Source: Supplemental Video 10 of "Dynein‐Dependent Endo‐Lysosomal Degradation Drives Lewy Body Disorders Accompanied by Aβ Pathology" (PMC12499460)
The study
The authors combine primary mouse hippocampal neurons with cultured hippocampal slices, or medium from such slices, taken from 9-month-old wild-type or 5xFAD mice (an Alzheimer's model with Aβ plaques). They ask how this environment affects the handling of α-synuclein preformed fibrils (PFFs) by neurons.

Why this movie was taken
It is one of a set of live recordings of neurons in microfluidic chambers, where neurites grow along narrow grooves. This one is the 5xFAD slice conditioned medium condition; a matching movie uses wild-type medium. Fibrils were added in the axonal chamber. Red is PFFs labelled with pHrodo red, a pH-sensitive dye that is dim in neutral medium and bright in acidic organelles after uptake. Only the red channel is seen, in a single panel showing a narrow horizontal strip. There is no printed clock or scale bar; frame interval, scale and which end faces the cell bodies are not given. The file has 30 frames.

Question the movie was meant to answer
How do the fibril-containing puncta behave over time along the axon in this medium: do they move, and if so which ones, how far and in which direction?

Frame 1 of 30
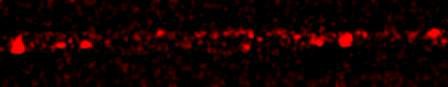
Axons running through a microfluidic groove have taken up α-synuclein fibrils added in the axonal chamber and hold them in acidic compartments, since pHrodo brightens only at low pH, so each bright punctum is most likely a late endosome or lysosome loaded with fibrils. In neurons generally, fibrils enter axons by endocytosis, the carriers acidify as they mature, and dynein hauls many of them along microtubules toward the cell body, where most degradative lysosomes reside; kinesins drive the opposite direction, and some organelles simply stay parked. The recording asks how this cargo behaves in medium conditioned by 5xFAD slices, which may carry Aβ, cytokines or other factors able to alter uptake, acidification or transport.

At the start, the fibril load is unevenly shared. Four large, intense puncta stand out: the largest near one end, two lying close together in the other half of the axon, and one near the opposite end. Two mid-sized puncta neighbour the largest, and many small, faint ones line the same narrow track. The large ones are probably enlarged lysosomes or clusters of organelles too close to resolve; the small ones could be single, less loaded or less acidic carriers. Dim signal fills the rest of the track and is clearly above the speckle outside, so the axon probably also holds fibril carriers too weak to resolve. The puncta sit at slightly different heights across the track, so more than one axon may share this groove. One frame cannot show motion, and the direction of the cell bodies is unknown.

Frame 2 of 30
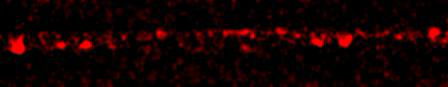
The axon holds its heavily loaded fibril organelles in place over this first interval. The largest puncta, and the mid-sized ones beside them, keep their positions and spacing, with only slight changes in outline. In neurons generally, large lysosomes or organelle clusters often stay parked because they are tethered, carry opposing motors that stall, or fit poorly through a thin axon. One still interval cannot choose among these, nor tell a lasting stop from a pause.

The smaller carriers are less certain. In the middle of the track, several faint puncta now merge into a short, nearly continuous streak, which could be small organelles shifting along a shared microtubule path. However, the dim signal flickers along the whole axon, including stretches with no distinct punctum, so none of these carriers can be followed from one frame to the next, and no direction of transport can be assigned.

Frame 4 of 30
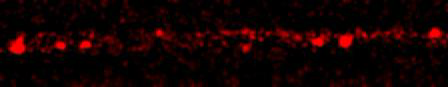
The axon's heavily loaded fibril organelles are still parked after two more frames. The largest puncta and the mid-sized ones near them keep their positions and spacing, which makes a very brief pause less likely. Their steady brightness also suggests that they remain acidic and retain their fibrils, though the brightest may be saturated and hide small changes.

The weaker carriers along the upper edge of the track behave differently. The short mid-axon streak breaks into dimmer pieces, and a distinct punctum between it and the paired large organelles fades into a fainter, patchy line. Just below the streak, a small punctum stays put, so not every small carrier is mobile. The fading could mean that organelles spread along the axon, left focus or became less acidic, but no punctum can be followed to a new position. The streak is therefore weak evidence for transport, and direction remains unassigned.

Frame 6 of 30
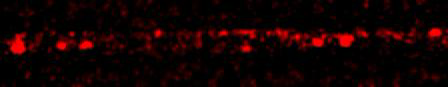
The axon keeps its main fibril load parked: the large and mid-sized organelles again hold their spacing. So do the small punctum below the mid-axon streak and the isolated one along the upper edge, about a third of the way along the strip. Immobility is therefore not limited to the most heavily loaded compartments, which makes poor fit through a thin axon a less complete explanation. Tethering or a lack of engaged motors could hold both sizes, though nothing here separates these.

The mid-axon streak re-forms over the same stretch, then shows a gap near one end. Its return weakens my earlier suggestion that its carriers had spread out or lost acidity. More likely, a row of small, weakly loaded organelles stays there, jiggling or hovering near the detection limit, although carriers replacing one another along a shared track would look similar. Faint signal beside the isolated punctum appears and vanishes without a traceable path, so directed transport is still not shown.

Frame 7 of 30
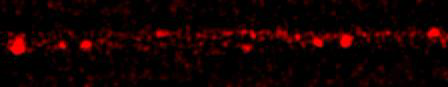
The isolated small organelle on the upper edge of the axon is the first to show a distinct change: its round signal lengthens along the axon toward the mid-axon streak, while its other end stays in place. A second, weakly loaded carrier may have drawn up beside it, or the organelle may be stretching or starting to move under motor pull. Because its original position remains occupied, this is a candidate for short-range movement rather than a completed run, and one frame cannot exclude flicker.

The large organelles stay parked. Of the two mid-sized organelles near the largest one at the end of the strip, the closer one dims without moving. It could have drifted out of focus or become less acidic; loss of fibrils is harder to argue from a single interval. The mid-axon streak also weakens again, which fits dim organelles fluctuating near the detection limit better than net transport.

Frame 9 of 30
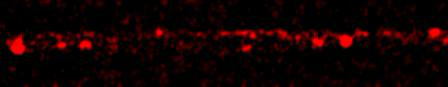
The axon still holds its larger fibril organelles in place, and both changes I flagged in the last note reverse here. The isolated organelle on the upper edge becomes compact again at its original position. A companion carrier could have paused beside it and left, but none can be followed away, so the candidate movement now looks more like a brief wobble or flicker than the start of a run. The mid-sized organelle that dimmed recovers part of its signal in place, which argues against lasting loss of fibrils or acidity and favours a focus or detection fluctuation.

The mid-axon streak strengthens over both frames and reaches in a thin line toward the paired organelles, with a short segment just beyond the larger one. Weakly loaded carriers, or perhaps a tubular endosome, probably line this path. Because the streak has faded and re-formed before, its growth does not show net transport.

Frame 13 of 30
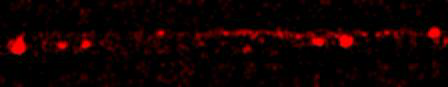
The axon still keeps its fibril-loaded organelles parked: over four more frames, the large and mid-sized puncta, the isolated organelle and the small one below the streak all stay within a slight wobble of their places. A faint tail beside one mid-sized organelle lasts a single frame and shows no departing carrier. Stalling now spans nearly half the recording, which suggests lasting anchorage or little net motor force, although the real duration is unknown.

The mid-axon streak breaks into beads and then re-forms, ending as its longest, most continuous line yet. A brighter spot near its end facing the isolated organelle recurs in place, favouring stationary, weakly loaded carriers over a passing stream. The beading weakens my suggestion of one tubular endosome. Fibrils stuck to the axon surface could also contribute, because pHrodo is dim rather than fully dark at neutral pH. The lengthening has no trackable front, so it does not show transport.

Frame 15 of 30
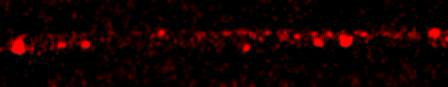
The axon keeps its fibril cargo parked at the halfway point, and even some of its dimmest carriers now look stationary. As the mid-axon streak breaks into beads, two faint puncta just beneath its far end, toward the paired organelles, recur at nearly the same positions in all three frames, as does one just beyond the larger of the pair. This favours a row of separate, weakly loaded organelles held in place over a passing stream, and further weakens the single-tubule idea. A bead stands out in the gap between the streak and the cluster toward the pair; faint signal lit that same site in several earlier frames, so a parked carrier rising above detection explains it better than new cargo arriving.

The small organelle below the streak becomes brighter and more compact without moving. Further acidification would raise pHrodo signal this way, and fusion with a neighbouring carrier could add fibrils, but no merger is visible and refocusing would look the same. Whether the gain lasts will help decide.

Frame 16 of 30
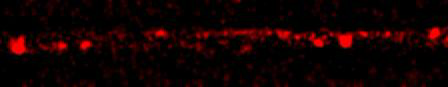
The small organelle below the mid-axon streak loses the brightness it had just gained, becoming dimmer and more diffuse at the same place. Lasting acidification or fusion with another loaded carrier should have held the signal up, so the gain I flagged last time was more likely a focus or detection fluctuation, or a brief wobble in depth. A rapid swing in luminal pH could also do this, but nothing here supports it specifically.

The axon's larger fibril organelles remain parked, and the isolated one on the upper edge only smears slightly along the axon, this time away from the streak. An organelle that lengthens first one way and then the other around a fixed site fits tethered jitter better than a directed run. The streak closes into a line again, and the cluster at its end toward the paired organelles brightens. Carriers could have gathered there, but none can be traced in, and the neighbouring small organelle did not visibly travel to join it.

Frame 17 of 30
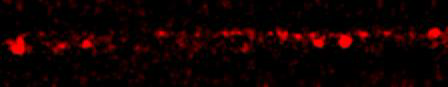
The axon's resolvable fibril-loaded organelles stay parked through another interval. The large compartments, the isolated organelle on the upper edge and the small one below the streak hold their sites. The mid-sized organelle closer to the largest one dims and spreads in place, as it did once before and then recovered, so a repeated focus or detection fluctuation is likelier than loss of fibrils or acidity.

The mid-axon streak opens again, leaving short segments and one compact bead in the gap before the cluster toward the paired organelles. Over this frame and the two before it, that bead sits slightly closer to the cluster each time. A weakly loaded carrier may be creeping along the axon, but the shift is less than the bead's own width, so noise, or neighbouring parked carriers lighting in turn, could produce it. The cluster itself keeps most of the brightness it gained last time, so that gain was not a single-frame flicker; gathered carriers, acidification or better focus could all sustain it. Dim patches beside the isolated organelle flicker like the rest of the axon's weak signal and do not show departing cargo.

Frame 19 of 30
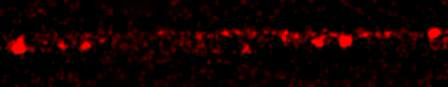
The axon moves none of its heavily loaded fibril organelles: the paired large ones, those at either end and the mid-sized ones all stay at their sites. The mid-sized organelle that had dimmed and spread tightens into a compact spot in place, but stays weak. Its position argues against departure; whether it has lost signal or sits slightly out of focus cannot be told yet.

The bead in the gap beyond the streak shifts another small step toward the cluster, then weakens and can no longer be followed. In all it has gone no more than about its own width, so it remains the best candidate for a short creep, not a demonstrated run, and no arrival at the cluster is seen.

The isolated organelle on the upper edge fades to a flat, weak patch. A faint punctum between it and the streak strengthens as it fades, but that punctum was already there and nothing crosses the gap. In the same frame the small organelle below the streak, dim just before, regains its brightness. Such opposite changes argue against bleaching or a uniform focus shift; small depth wobbles of individual anchored organelles, or detection noise, are likelier. A signal briefly bridging the paired organelles breaks up without either moving, so fusion is not supported.

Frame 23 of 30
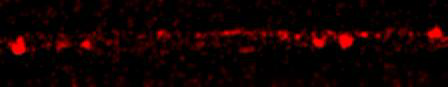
The axon keeps its resolvable fibril cargo anchored through four more frames, so stalling now spans about three quarters of the recording. The isolated organelle on the upper edge regains its brightness at its old site, so its earlier fading was not departure or lasting loss of acidity. It then sprouts brief tails, one on each side in turn, again without leaving, as expected for a tethered organelle jittering or for noise around a fixed one.

The small organelle below the streak almost disappears for one frame, returns at the same spot, then flattens. A round trip cannot be strictly excluded between frames, but a dip in focus or detection is simpler. The mid-sized organelle closer to the largest one recovers its signal, then weakens and spreads again.

The weak carriers change more. The cluster between the streak and the paired organelles becomes the brightest it has been, while the end of the streak nearest it falls to its weakest so far. Carriers moving from one to the other would do this, but none is seen crossing, so local changes in acidity or focus are equally possible. The streak also briefly forms a line reaching toward the isolated organelle, then shortens, with no trackable front. Weakly loaded puncta beyond the larger of the pair mostly recur in place.

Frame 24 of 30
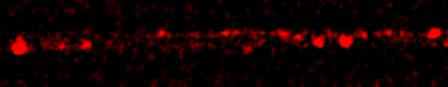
The axon still shows no net movement of its fibril cargo: the large organelles, the isolated one on the upper edge and the mid-sized pair all keep their sites. The clearest change lies between the paired organelles and the one at the far end, where a weakly loaded punctum on the upper edge brightens. Faint signal already occupied that spot, so a parked carrier rising above detection is likelier than new cargo arriving. Acidification could raise its pHrodo signal, but one frame cannot separate that from refocusing or noise.

The small organelle below the streak, flattened before, becomes compact again in place, which fits wobble around an anchor. The mid-sized organelle closer to the largest one partly regains a compact core, while faint signal bridges it to its neighbour. Neither shifts toward the other, so exchange or fusion is not supported. The streak again resolves into beads without any traceable run.

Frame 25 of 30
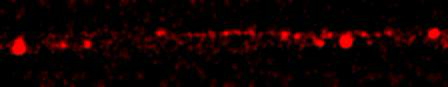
The axon's small organelle below the mid-axon streak nearly vanishes, while the streak just above its site closes into a line and gains a bright bead. The organelle could have hopped sideways onto that path, but no intermediate position is seen and faint signal already lay along the streak. Because it has almost disappeared once before and returned to the same spot, a dip in focus or detection is still likelier than release from its anchor; its return would settle this.

The smaller of the paired large organelles also dims and narrows in place, with faint patches just above it. Its larger partner stays bright, so bleaching or a uniform focus change is a poor explanation; a depth wobble, or organelles in a cluster shifting slightly apart, could do this. The punctum that brightened beyond the pair weakens again, giving no support to lasting acidification there. The remaining heavily loaded organelles stay parked, and no directed run appears.

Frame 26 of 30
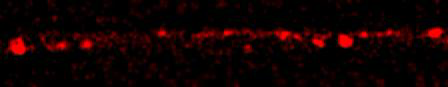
The axon has not released the small organelle below the mid-axon streak: it reappears as a compact spot at its old site, the return I said would settle last frame's disappearance. It comes back weaker than two frames ago, so some lasting loss of signal is possible, but a dip in focus or detection fits the near-loss and return in place best. The streak above it fades and gaps at the same moment, so a sideways hop and back cannot be strictly excluded, but it would still leave no net transport.

The smaller of the paired large organelles regains a little of its brightness in place, too little to tell whether its dimming was temporary. Its larger partner loses a small bulge on its upper side while its body stays put, as a cluster rearranging slightly or a shape fluctuation would do; no fragment can be followed away. The cluster between the streak and the pair becomes its brightest yet at the same place, so its gain has built up over many frames; further acidification, added carriers or slow refocusing could each explain it. The weakly loaded punctum beyond the pair brightens again at its site, adding to the evidence for parked carriers flickering around the detection limit.

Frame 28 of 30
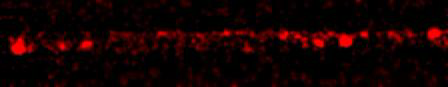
The axon still keeps its fibril cargo parked, with every large and mid-sized organelle at its site as the recording nears its end. The two mid-sized organelles both grow short tails in the same direction, away from the mid-axon streak, then become compact again without moving. A shared pull along one axon could do this, but a detection artefact is just as plausible.

The small organelle below the streak nearly vanishes again and returns at its old place, more diffuse, again favouring a dip in focus or detection over release. Between the streak's end cluster and the smaller of the paired organelles, weakly loaded signal resolves into several beads, one of them lower in the track. That lower site has lit up in several earlier frames, and faint signal also rises elsewhere along the axon in the same frame, so a parked carrier crossing the detection limit is likelier than cargo that shifted or arrived there.

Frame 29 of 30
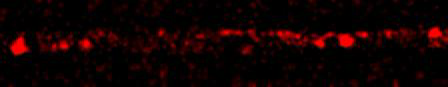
The axon still shows no transport of its resolvable fibril cargo with one frame left: the paired large organelles, those at either end and the mid-sized ones all keep their sites. The small organelle below the mid-axon streak weakens but stays visible in place, again arguing against release from its anchor, and the isolated one on the upper edge dims without leaving.

The other changes lie in the weakest signal. A faint line along the upper edge, between the mid-sized organelles and the isolated one, disappears, leaving dim patches nearer the mid-sized pair. Carriers could have run that way, but no bead can be matched across the gap and dim signal flickers like this along the whole axon, so loss of detection is likelier. Elsewhere the streak strengthens, its end cluster stretches along the axon, and a thin arc bridges the paired organelles. A similar bridge broke up earlier without either moving, so this does not show fusion. Short wobble of parked, weakly loaded carriers, plus noise, explains these changes without directed transport.

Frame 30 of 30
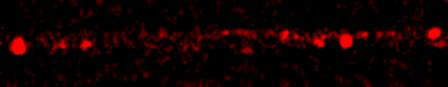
The axon ends the recording with its resolvable fibril cargo where it began: the paired large organelles, those at either end and the mid-sized pair keep their sites, and no well-resolved organelle has shifted by more than about a third of its own width. The stretched end cluster of the streak becomes compact again and the arc between the paired organelles breaks up without either moving, so neither extension was a run or a fusion. The streak weakens and the isolated organelle stays a weak patch, as it has been before.

Across the movie, most organelles wobble or flicker around fixed sites, while slower changes run beneath the flicker: the end cluster has become brighter, and the small organelle below the streak and the half of the streak toward the pair have become dimmer, each by about a quarter. Opposite changes rule out simple bleaching, but acidification, a slow focus tilt or unseen exchange of carriers remain open. Lasting anchorage, opposed motors or weak motor engagement could explain the lack of travel. Faint carriers, or fast ones moving between frames, could be missed, and one axon cannot show whether the 5xFAD medium causes the stalling.

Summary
Axons take up α-synuclein fibrils by endocytosis, and the carriers acidify as they mature, which brightens pHrodo. In neurons generally, dynein carries many such late endosomes and lysosomes toward the cell body, kinesins drive the opposite direction, and some stay parked. Here the axon (or several sharing the groove) starts with an uneven load: four large, intense organelles, two mid-sized ones and a row of faint puncta. From frame 1 to frame 30 the resolved organelles keep their sites, none shifting by more than about a third of its own width. The isolated organelle on the upper edge lengthens at frame 7 and again, the other way, at frame 16, without leaving. The small organelle below the mid-axon streak nearly vanishes at frame 25 and returns, weaker, at frame 26. Beneath this flicker run slow changes: from the first ten frames to the last ten, the cluster between streak and pair brightens by about a quarter, while the small organelle and the half of the streak toward the pair dim by about a quarter. Real durations are unknown.

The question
The resolvable fibril-containing puncta do not travel: frames 1, 7, 17, 25 and 30 show them at the same sites. The only candidate movement is a faint bead between the streak and the cluster, which creeps toward the paired organelles by at most about its own width over frames 15–19 and is then lost; noise, or neighbouring carriers lighting in turn, could produce it. The end facing the cell bodies is unknown, so no retrograde or anterograde direction can be given. In the matching wild-type strip most puncta are parked too, but one small organelle hops about one organelle width over roughly three frames (21–24), and the LysoTracker recording of that strip shows the same hop. A hop of that size and brightness would therefore probably have been seen here; faint carriers, or fast ones crossing between frames, could still be missed. One hop against none, in one strip each, does not show that 5xFAD medium causes stalling; that needs replicates.

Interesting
1. Organelles with very different signals are all parked, so poor fit of large lysosomes in a thin axon is not a sufficient explanation. Much of this could occur without 5xFAD factors: in cortical neurons only about 23% of lysosomes moved even in controls, α-synuclein fibrils halved the moving fraction of endosomes, and Aβ oligomers cut moving lysosomes to 4.5% (PMC9118757). Aβ oligomers can also immobilise axonal organelles by disrupting dynein–Snapin coupling (PMC5235353), a candidate here but untested. Imaging mitochondria in the same axons, with and without fibrils and in both media, would show whether all transport stalls or only fibril cargo.

2. pHrodo brightness does not track LysoTracker one to one. In the companion LysoTracker recording of this same strip, the largest organelle and the mid-sized ones stain strongly, the pair moderately, and the equally bright pHrodo organelle at the far end only weakly. Acidity may therefore differ along the axon, with fibril load making up the difference, although staining or illumination may be uneven. The cluster and the larger of the pair gain LysoTracker signal over time, which fits slow acidification but also a slow focus tilt, with low confidence. Fibrils carrying both pHrodo and a pH-insensitive dye, imaged in z-stacks, would separate these.

3. The faint streak keeps resolving into beads at recurring places (frames 13–17), suggesting a row of weakly loaded, mostly parked carriers. It has little LysoTracker signal above its surroundings, so I am less sure these are acidic organelles: surface-bound fibrils could contribute. Quenching extracellular dye, neutralising organelles with bafilomycin and labelling axon membrane would test this.

